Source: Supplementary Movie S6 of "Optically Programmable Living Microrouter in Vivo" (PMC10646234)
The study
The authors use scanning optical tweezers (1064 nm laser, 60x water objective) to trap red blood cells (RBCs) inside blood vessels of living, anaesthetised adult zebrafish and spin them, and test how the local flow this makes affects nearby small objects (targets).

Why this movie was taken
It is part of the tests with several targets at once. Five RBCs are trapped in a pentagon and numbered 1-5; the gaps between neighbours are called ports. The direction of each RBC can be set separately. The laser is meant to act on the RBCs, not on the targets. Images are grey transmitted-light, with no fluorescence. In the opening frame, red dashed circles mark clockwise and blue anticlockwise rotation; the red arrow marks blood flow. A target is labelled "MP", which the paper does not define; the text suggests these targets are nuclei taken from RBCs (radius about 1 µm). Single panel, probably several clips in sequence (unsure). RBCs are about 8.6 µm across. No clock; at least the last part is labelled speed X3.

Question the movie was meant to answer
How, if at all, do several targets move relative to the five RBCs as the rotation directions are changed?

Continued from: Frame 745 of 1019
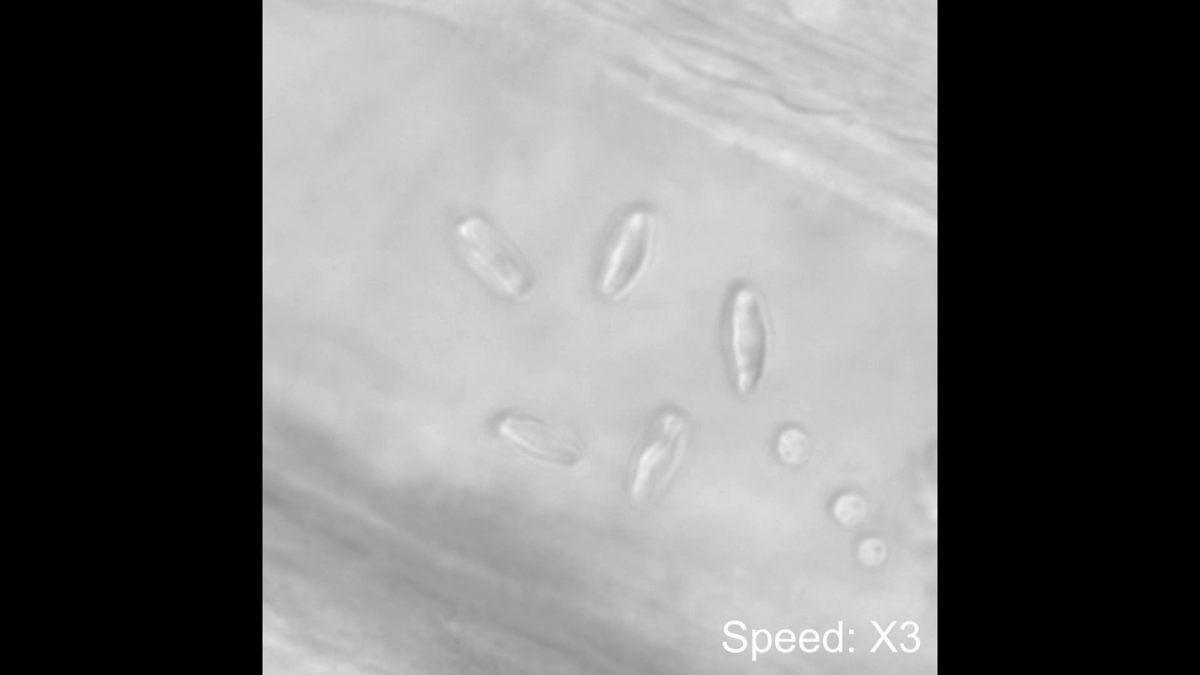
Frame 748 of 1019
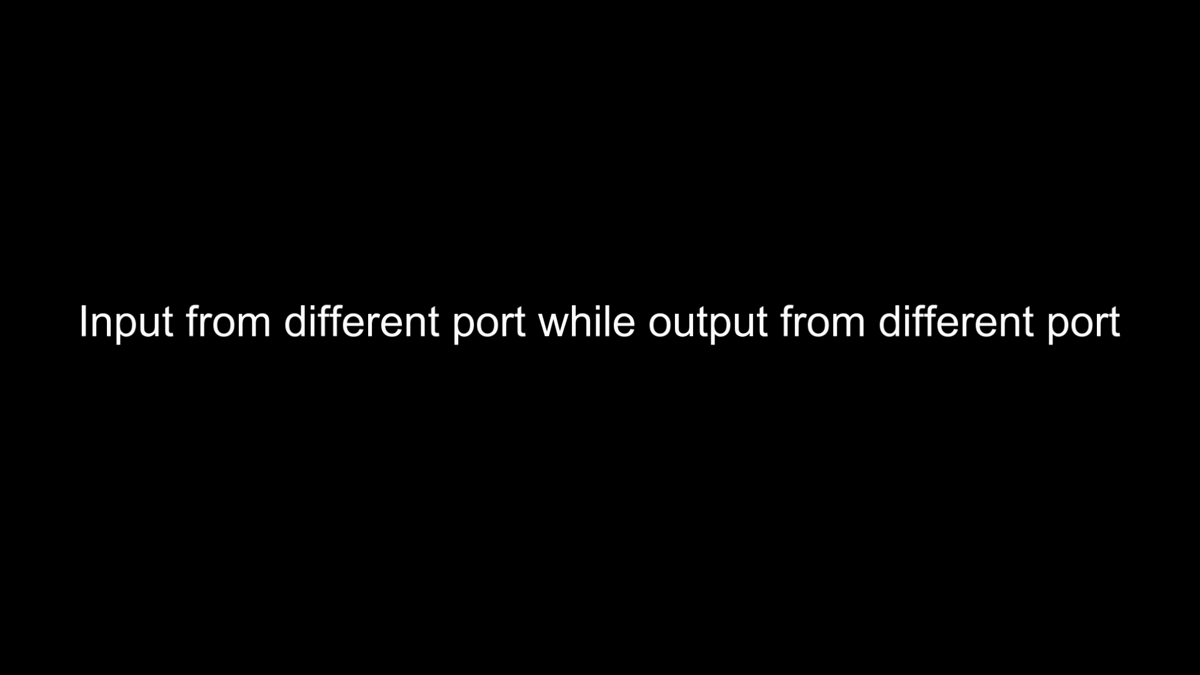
The fixed-inlet run ends with the ring still spinning but its delivered targets essentially at rest. In one step cells 1, 2 and 5 change angle by similar amounts while 3 and 4 mirror them, so the one-inlet, one-outlet pattern holds. The latest target, nearest gap 4–5, shifts outward by only a few tenths of a micrometre at most. The other two stay put, which fits a short-range outflow but covers too little time to rule out wall contact.

The title card then announces the next test: both entry and exit ports will vary. No cells are visible, so nothing has been shown yet. Moving the outlet means changing where a clockwise cell is followed by an anticlockwise one around the numbered ring; reversing cell 5, for example, should shift it to gap 5–1 if cell 1 stays anticlockwise.

This could be the cleanest test against background drift, because every exit so far was roughly downstream. Exits across or against the marked blood flow would point strongly to the red cells.

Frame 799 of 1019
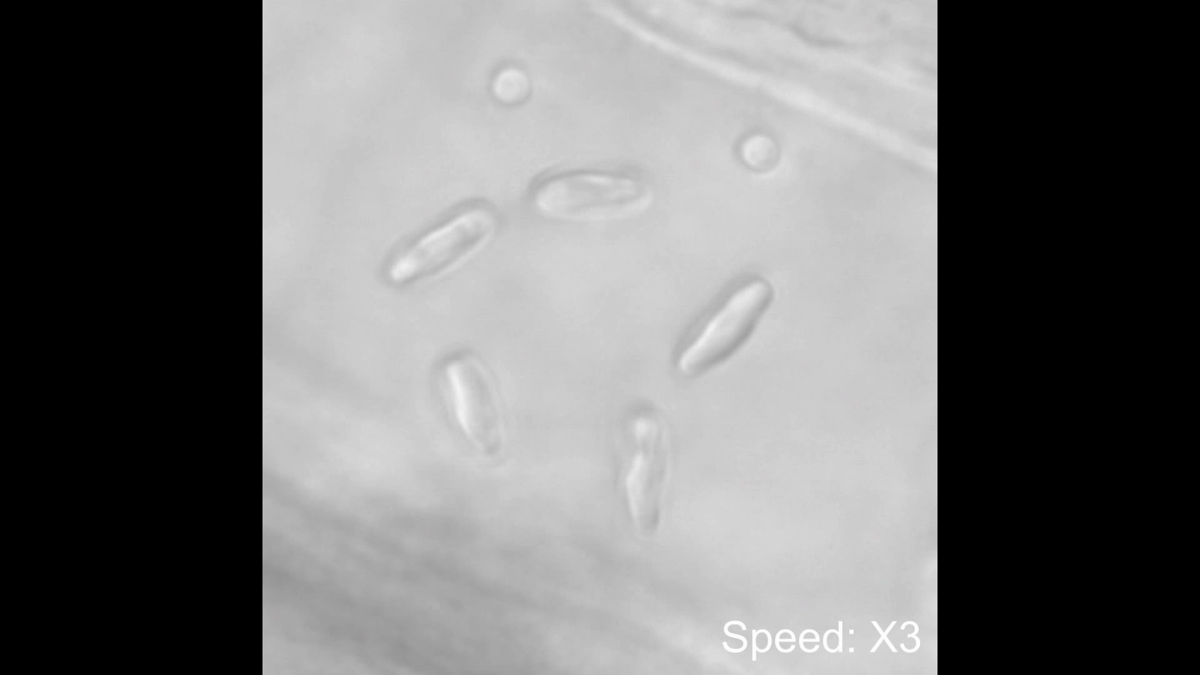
The trapped red cells have been set up again, now to test whether inlet and outlet can both be moved, but nothing has been delivered yet. Five cells surround clear plasma, and two targets wait outside adjacent gaps, one on either side of the cell nearest the visible vessel margin. Because these gaps share that cell, reversing it alone could move the inlet from one to the other, while moving the outlet would need another reversal elsewhere in the ring.

The long axes differ and some profiles are broader than others, as expected for separately steered flattened cells, but this single view shows neither spin nor direction. Both targets lie roughly one cell length from their gaps, where viscous pull is probably weak. One is also within about half a cell length of the margin, so wall drag or contact could delay it. If the cells direct transport, the targets should enter separately and leave by different gaps; a shared drift would move both together.

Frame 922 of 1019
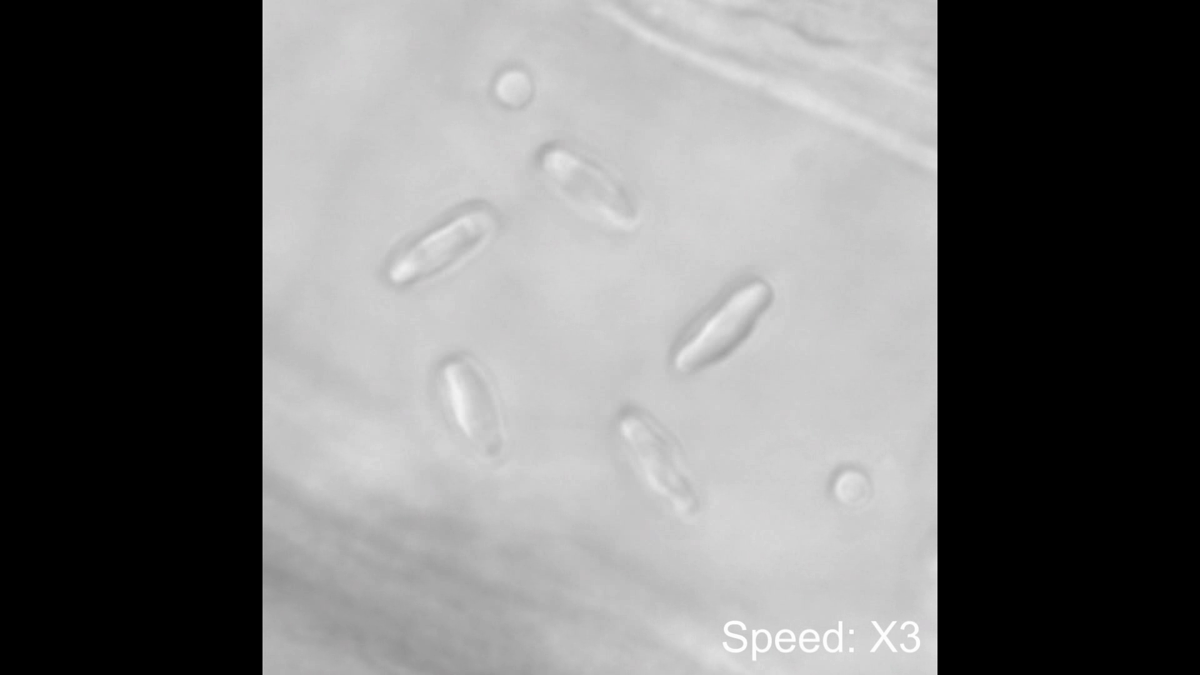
The ring delivers the target that waited nearer the vessel margin. It starts inward at once, is drawn into the gap between the margin-side cell and its downstream neighbour, passes through the enclosed plasma around the inner side of that neighbour, emerges from the next gap and stops about one and a half cell lengths out. Proximity to the wall did not hold it back, and its inward leg again runs across the marked blood flow and slightly against it. It darkens inside the ring and brightens outside, probably through a change in depth.

The downstream neighbour turns opposite to the other four cells, so both its gaps join counter-rotating cells and its inner side drags plasma from inlet to outlet. If the numbering carries over, this is in by 1–5 and out by 4–5, the original route, so a movable outlet is not yet shown.

Late on, the margin-side cell and then the cell across the outlet lose step with the remaining two, probably as both reverse. That would open an inlet beside the second target and shift the outlet to the neighbouring gap, probably 3–4. The second target remains essentially still, so it is probably being held.

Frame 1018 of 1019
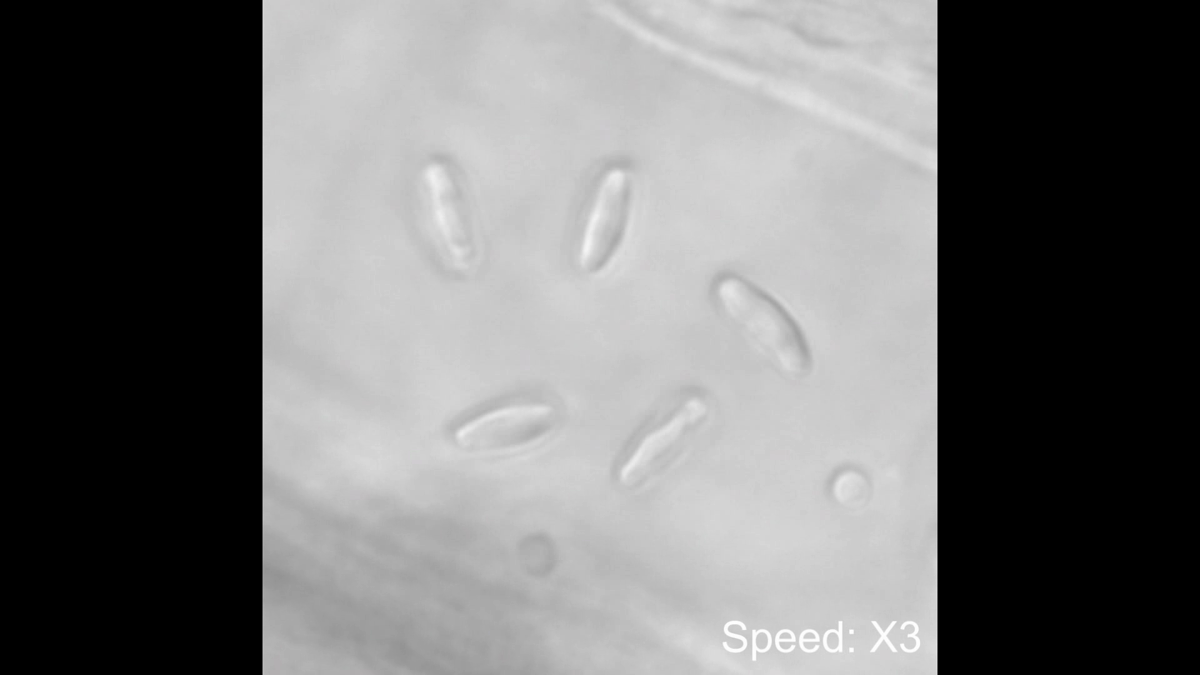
The ring delivers the second target by a new inlet and a new outlet. The target stays fixed for some time after the rotation pattern has changed, then leaves its place, passes through gap 1–2, crosses the enclosed plasma, rounds the tip of cell 4 in gap 3–4 and reaches about one cell length outside, still slowing (numbering inferred). Because the reversals do not start it, something probably held it and then let go.

Cells 1, 4 and 5 now turn in step while 2 and 3 mirror them, confirming the suspected reversals of 1 and 4. Sense changes only at gaps 1–2 and 3–4, where drag from counter-rotating neighbours should drive plasma in and out. Both ends of the route have moved as predicted.

This path cuts obliquely across the vessel, roughly 60° to its visible margin, so drift along the vessel explains it poorly. The first target stays where it was delivered, but since it is probably held, its stillness says little about background flow. No exit directly against the bloodstream was tried. The target darkens while crossing, probably by changing depth, so the flow may not be purely in-plane.

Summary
Five trapped zebrafish red cells work as a tiny pump and router. Each spinning cell drags plasma round with it. Neighbours turning oppositely drive plasma through their shared gap, so inlet and outlet lie where rotation sense switches around the ring. Frame 52 marks the starting directions; later ones are inferred from which cells turn in step and which mirror each other.

In the first test, three targets leave by gap 4–5. They enter by 1–5 (by frame 274), then by 1–2 (by 397) and 2–3 (by 451), as cell 1 and then cell 2 apparently reverse. From frame 505, three targets queue outside gap 2–3. With no further reversal, all pass singly to 4–5 by frame 745. In the last test (799–1018), one target goes from 1–5 to 4–5 by 922; after cells 1 and 4 apparently reverse, another goes from 1–2 to 3–4. All eight targets can be seen crossing inside the ring. Most stop within about two cell lengths, probably because the flow fades and because a trap then holds them.

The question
The targets enter and leave the ring by gaps between counter-rotating cells, and their route changes when rotation directions change. The movie answers this clearly for route selection: see frames 52–451 for a moving inlet, 505–745 for repeated use of one inlet, and 799–1018 for a changed outlet.

It answers the cause only partly. Both entries through gap 1–5 run across and slightly against the marked blood flow, and the last path is oblique, so simple drift fails. Inside the ring most targets change focus, as loose particles would. Outside it, waiting and delivered targets seem to be held, so their timing and resting places do not measure the flow. No stopped-cell or targets-only laser control is shown, and no target exits directly upstream.

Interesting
1. Targets outside the ring are probably held by extra laser traps. They stay fixed to about 0.1 µm, start well after the reversals (frames 230–271, 920–967), and one shifts sideways in steps (603–623). Two runs share a resting spot although the vessel tissue moved about 1 µm between them, and a stray particle moves upstream into a delivered target (403–447). In earlier work a fast-switching scanning tweezer held several objects at once [PMC7375249]. Wall contact remains possible but less likely. Test: log every trap position and repeat with traps on the red cells only.

2. Most targets change brightness or focus while crossing; several darken inside the ring, and the last ends dark (frame 1018). Flow may lift or sink them, or they may tilt. A depth change is likely, its cause uncertain. Test: track targets and tracer beads in three dimensions.

3. The targets look round and, scaled to 8.6 µm red cells, roughly 2.4 µm across, near the suggested 2 µm for nuclei, although fish red-cell nuclei are usually oval. They could be rounded nuclei, or small cells or fragments. Confidence is low because blur shifts edges. Test: a DNA dye plus a thrombocyte reporter (cd41:GFP).

